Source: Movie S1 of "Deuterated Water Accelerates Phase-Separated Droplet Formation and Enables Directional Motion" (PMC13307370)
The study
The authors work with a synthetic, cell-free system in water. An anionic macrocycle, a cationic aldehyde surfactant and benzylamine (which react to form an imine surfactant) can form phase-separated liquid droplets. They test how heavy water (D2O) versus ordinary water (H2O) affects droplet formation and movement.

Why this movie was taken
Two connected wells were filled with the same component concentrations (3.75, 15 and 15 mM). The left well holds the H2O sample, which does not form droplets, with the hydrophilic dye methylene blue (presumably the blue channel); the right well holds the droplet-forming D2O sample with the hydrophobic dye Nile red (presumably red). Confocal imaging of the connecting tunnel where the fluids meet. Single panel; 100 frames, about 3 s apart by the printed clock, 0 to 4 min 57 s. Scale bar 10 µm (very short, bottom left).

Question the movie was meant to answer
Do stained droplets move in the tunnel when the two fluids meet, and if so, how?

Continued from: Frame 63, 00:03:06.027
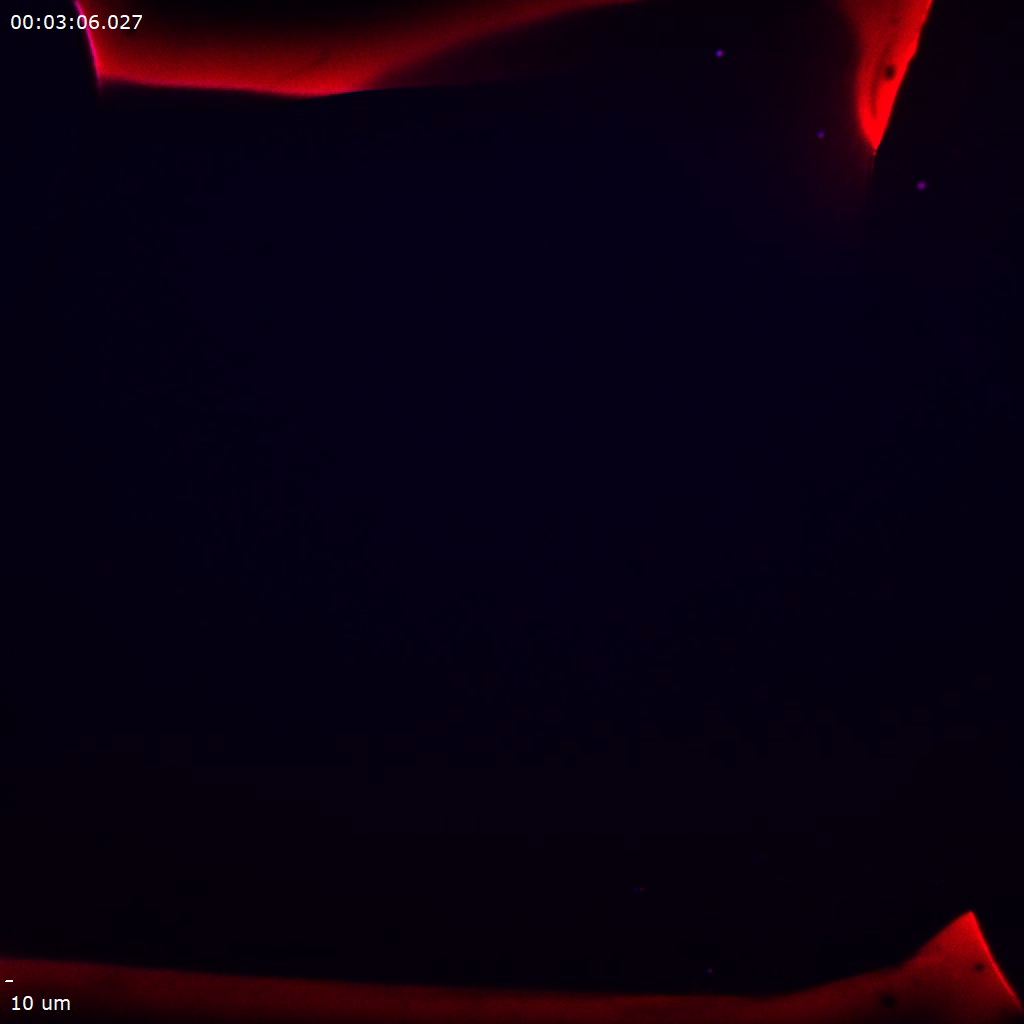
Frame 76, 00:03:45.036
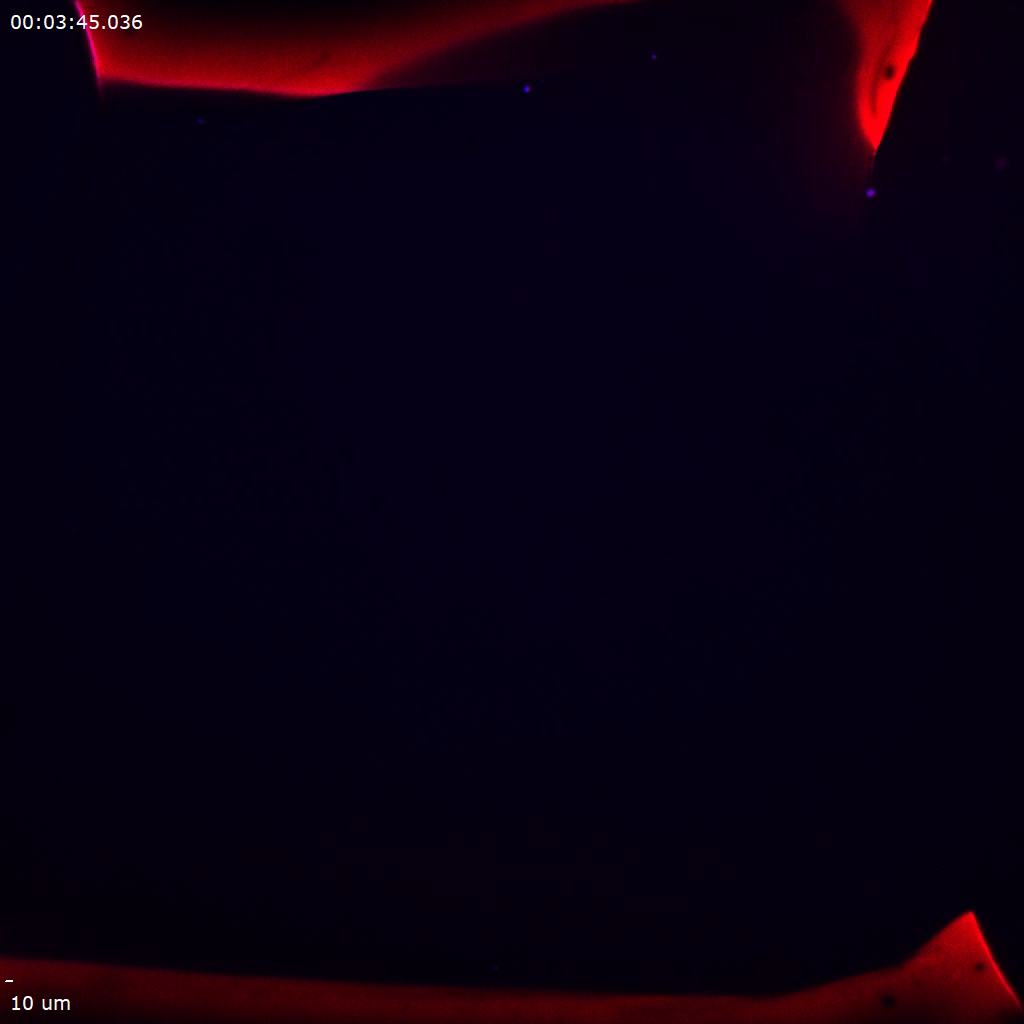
The exchange flow is only a few µm/s high along the upper wall but still carries droplets at 30-45 µm/s through mid-channel. Between about 3:15 and 3:45 two droplets run down the middle; one crosses almost the whole tunnel in under 30 s, slowing from about 45 to 30 µm/s, and fades only as it reaches the H2O end. Similar lanes carried droplets at 50-60 µm/s earlier, so the weakening is real.

Two others follow one another through the recess. The leader speeds up from about 5 to 8 µm/s as it leaves along the wall, while the follower starts near 5 µm/s and picks up to about 7. These location-dependent speeds again fit streamlines spreading and converging.

The slow droplet finally reaches the wall tip, rising from about 1 to 2 µm/s. It gains methylene blue relative to Nile red while staying compact, which strengthens the case for dye exchange over a focus effect. The recess leader shifts the same way, and the mid-channel pair also carries more methylene blue than Nile red. These droplets remain visible while exchanging dye, so any dissolution is slow, perhaps because nearby fluid retains enough D2O.

Another droplet, mostly showing methylene blue, slides along the upper wall at 11-14 µm/s to near the H2O well. Few droplets now enter along the lower wall.

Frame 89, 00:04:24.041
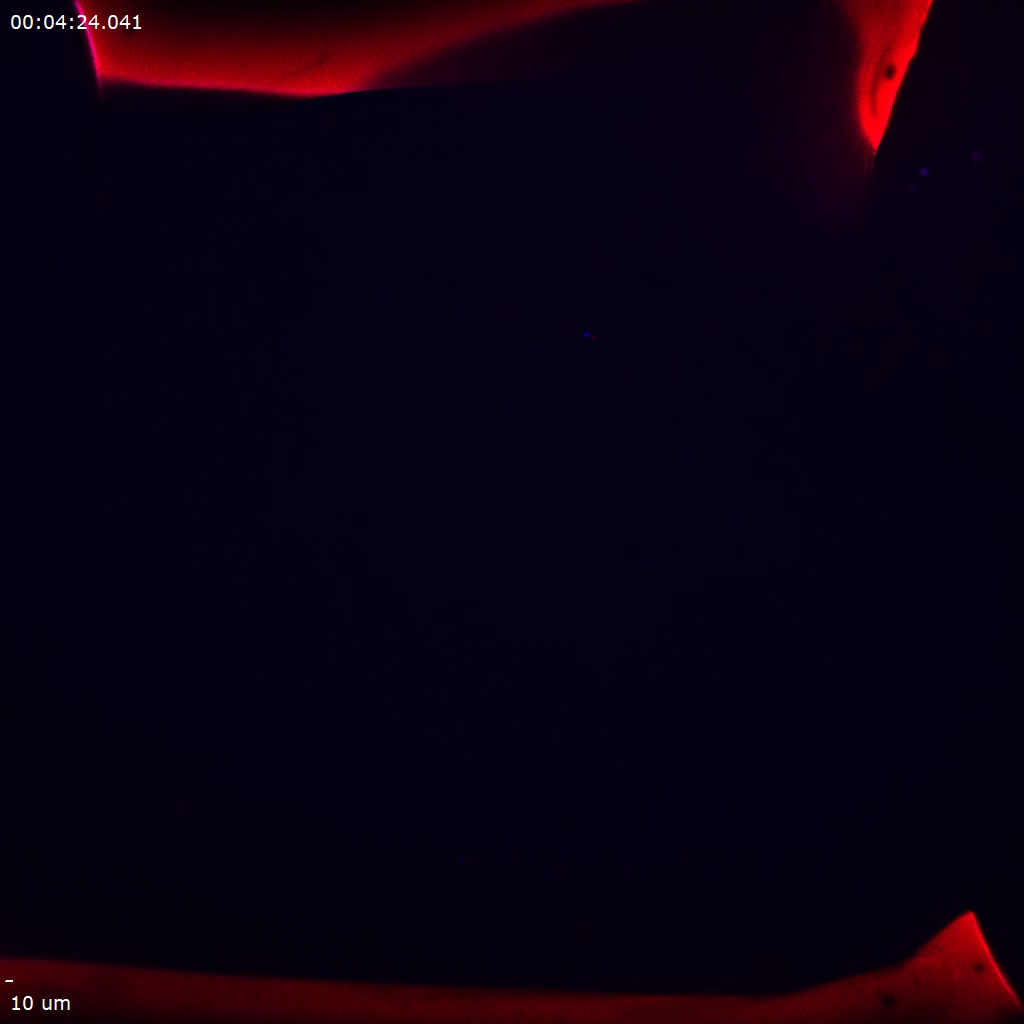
The droplets are still carried by an exchange flow that is slow at the upper wall but not in mid-channel. A droplet rich in methylene blue enters from the D2O side at about 4:15 and shifts about 220 µm toward the H2O well between 4:18 and 4:24, at 35-40 µm/s; fainter ones showing mainly methylene blue follow similar lines at 30-40 µm/s. Comparable central lanes carried droplets at about 75 µm/s near 1:45 and 50 µm/s near 2:45, so the stream has weakened without stopping. The droplet's Nile red and methylene blue spots are offset along its path, probably because it moved between channel scans.

The recess pair continues along the upper wall, speeding up to about 10 µm/s, while the dye-exchanging slow droplet curves past the wall tip at 2-3 µm/s. All three fade to invisibility between about 3:57 and 4:15, short of the H2O well. Dissolution in H2O-enriched fluid is plausible, but loss of focus is not excluded, especially at the tip, where earlier droplets dimmed and recovered. On the D2O side, others creep in at about 0.8 µm/s; the nearer one brightens mainly in methylene blue, through dye uptake or entry into focus.

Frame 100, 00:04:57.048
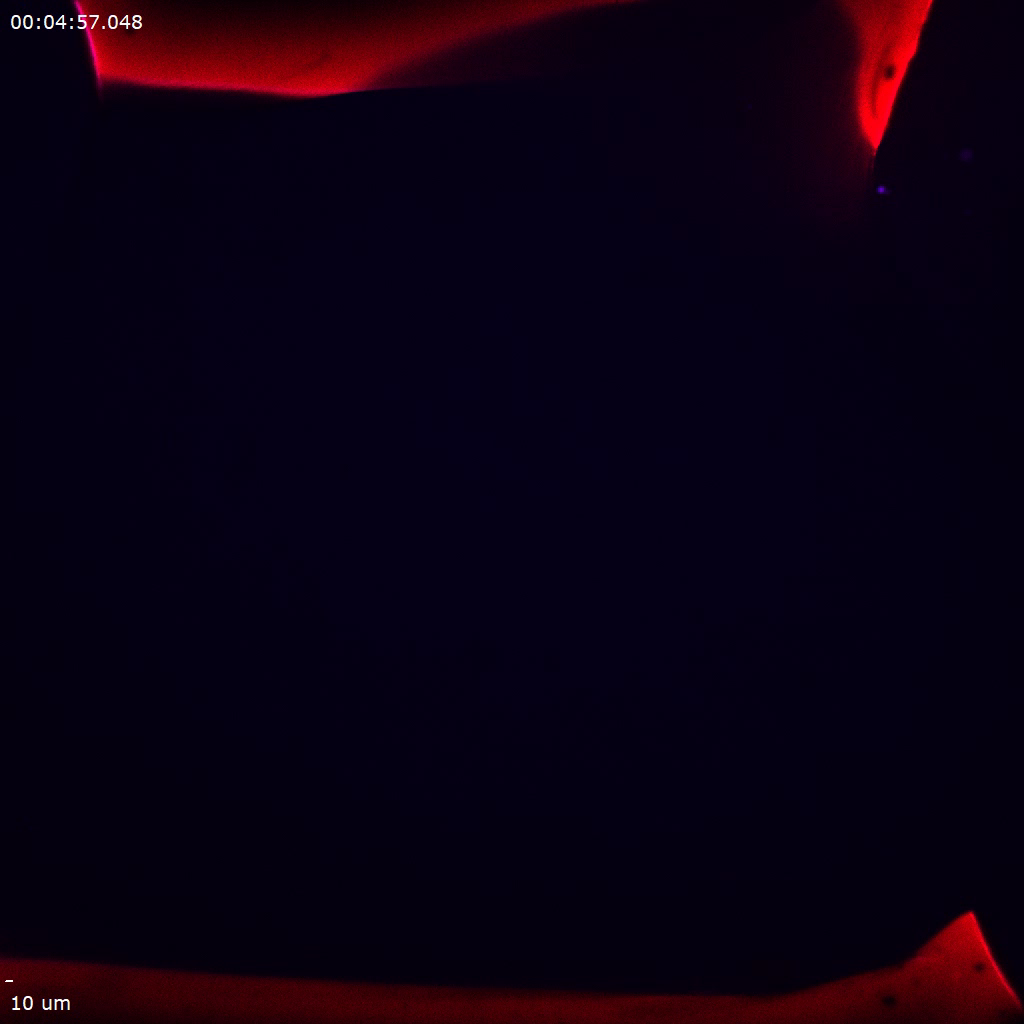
The exchange flow is still running after nearly five minutes, and the few remaining droplets keep moving toward the H2O well at speeds set by position. The nearer droplet on the D2O side speeds up from about 1.5 to just over 2 µm/s as it reaches the wall tip, matching earlier passages, and brightens in both dyes through focus or uptake. Its fainter neighbour, farther out, creeps at about 0.4 µm/s.

The mid-channel droplet can be followed for another 18 s along the same line at 30-35 µm/s, fading as it nears the H2O end, which confirms a faster central stream. Small, mainly methylene blue-stained droplets still drift along the lower side at 20-25 µm/s, and another appears briefly near the D2O-side mouth.

Overall, the droplets clearly move, but the shared routes favour carriage by flow, perhaps density-driven, over self-propulsion. Fluid velocity was not measured separately, so a gradient-driven contribution remains possible; the D2O-D2O control would help test it. The methylene blue background barely changes in the centre and creeps up near the lower wall.

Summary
In this cell-free system, an imine surfactant formed reversibly from aldehyde surfactant and benzylamine probably associates with an anionic macrocycle, giving liquid droplets in D2O but not in H2O at these concentrations. At 0 s, H2O solution occupied part of the tunnel beside a probable air pocket. By 3 s the pocket was gone, D2O-side fluid had surged in and droplets streaked along the tunnel. By 9 s it had swept the methylene blue front out toward the H2O well. From about 36 s, methylene blue returned, suggesting recirculation or counterflow at another depth. Droplets kept drifting toward the H2O well: over 100 µm/s in the lower mid-channel at about 0:35, 25-45 µm/s beside the lower wall and about 5-12 µm/s high along the upper wall. All sped up around the D2O-side wall tip. The central stream weakened to about 75 µm/s by 1:45 and 35 µm/s by 4:20. From about 1:40, visible droplets showed progressively more methylene blue relative to Nile red. Droplets became scarce. Several in the upper lanes faded inside the tunnel, through dissolution or loss of focus, while others reached the H2O end along the lower wall and, near 3:45, in mid-channel. A few were still moving at 4:57.

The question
The movie clearly answers whether the droplets move, but only partly how. Nearly every droplet that can be tracked, from the first seconds to the end, travels from the D2O side toward the H2O well. Speed depends on location: neighbours share headings, and successive droplets accelerate at the same wall tip and slow in the recess (1:18-1:48, 2:27-3:45, 4:57). This favours carriage by exchange flow, probably started by filling or air-pocket loss and perhaps sustained by D2O's greater density. In a companion recording the first surge ran the other way, so its direction probably depends on filling. A gradient-driven contribution cannot be excluded, because fluid velocity was not measured independently. Of two companion recordings with droplets in both wells, one keeps a drift toward the methylene blue side at about 17-35 µm/s in its lower half, and the other drifts only 1-3 µm/s the opposite way. If the second is the D2O-D2O control, which the file list does not say, the lasting drift needs the isotope difference. That would still not show whether it acts through density or on the droplets themselves.

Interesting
1. The droplets exchange dye: mainly Nile red at 0:54, they show more methylene blue than Nile red by 3:45, and one slow droplet changes while staying compact. Droplets that stay in place in two companion recordings do the same, which argues against a focus effect. They may take up cationic dye through the anionic macrocycle. Fairly sure of the exchange, unsure of the route; measure partitioning with each dye alone, in z-stacks, with bleaching and crosstalk controls.

2. Droplets persist for tens of seconds or longer in fluid carrying methylene blue, although H2O should not support them. Dissolution may be slow, or local D2O may remain high; dye does not report isotope content. Low confidence that their fading is dissolution; track droplet volume in 3D during controlled D2O dilution, or map D2O by Raman imaging.

3. Nile red builds up along both side walls within the first minute and keeps spreading, its depth into the upper wall roughly doubling from 0:42 to the end. Companion recordings show the same. The wall material probably absorbs dye, perhaps fed by wetting droplet phase, which could deplete droplets. Sure of the build-up, less sure of the cause; compare wall materials and dye-only solutions, and label the surfactant independently.

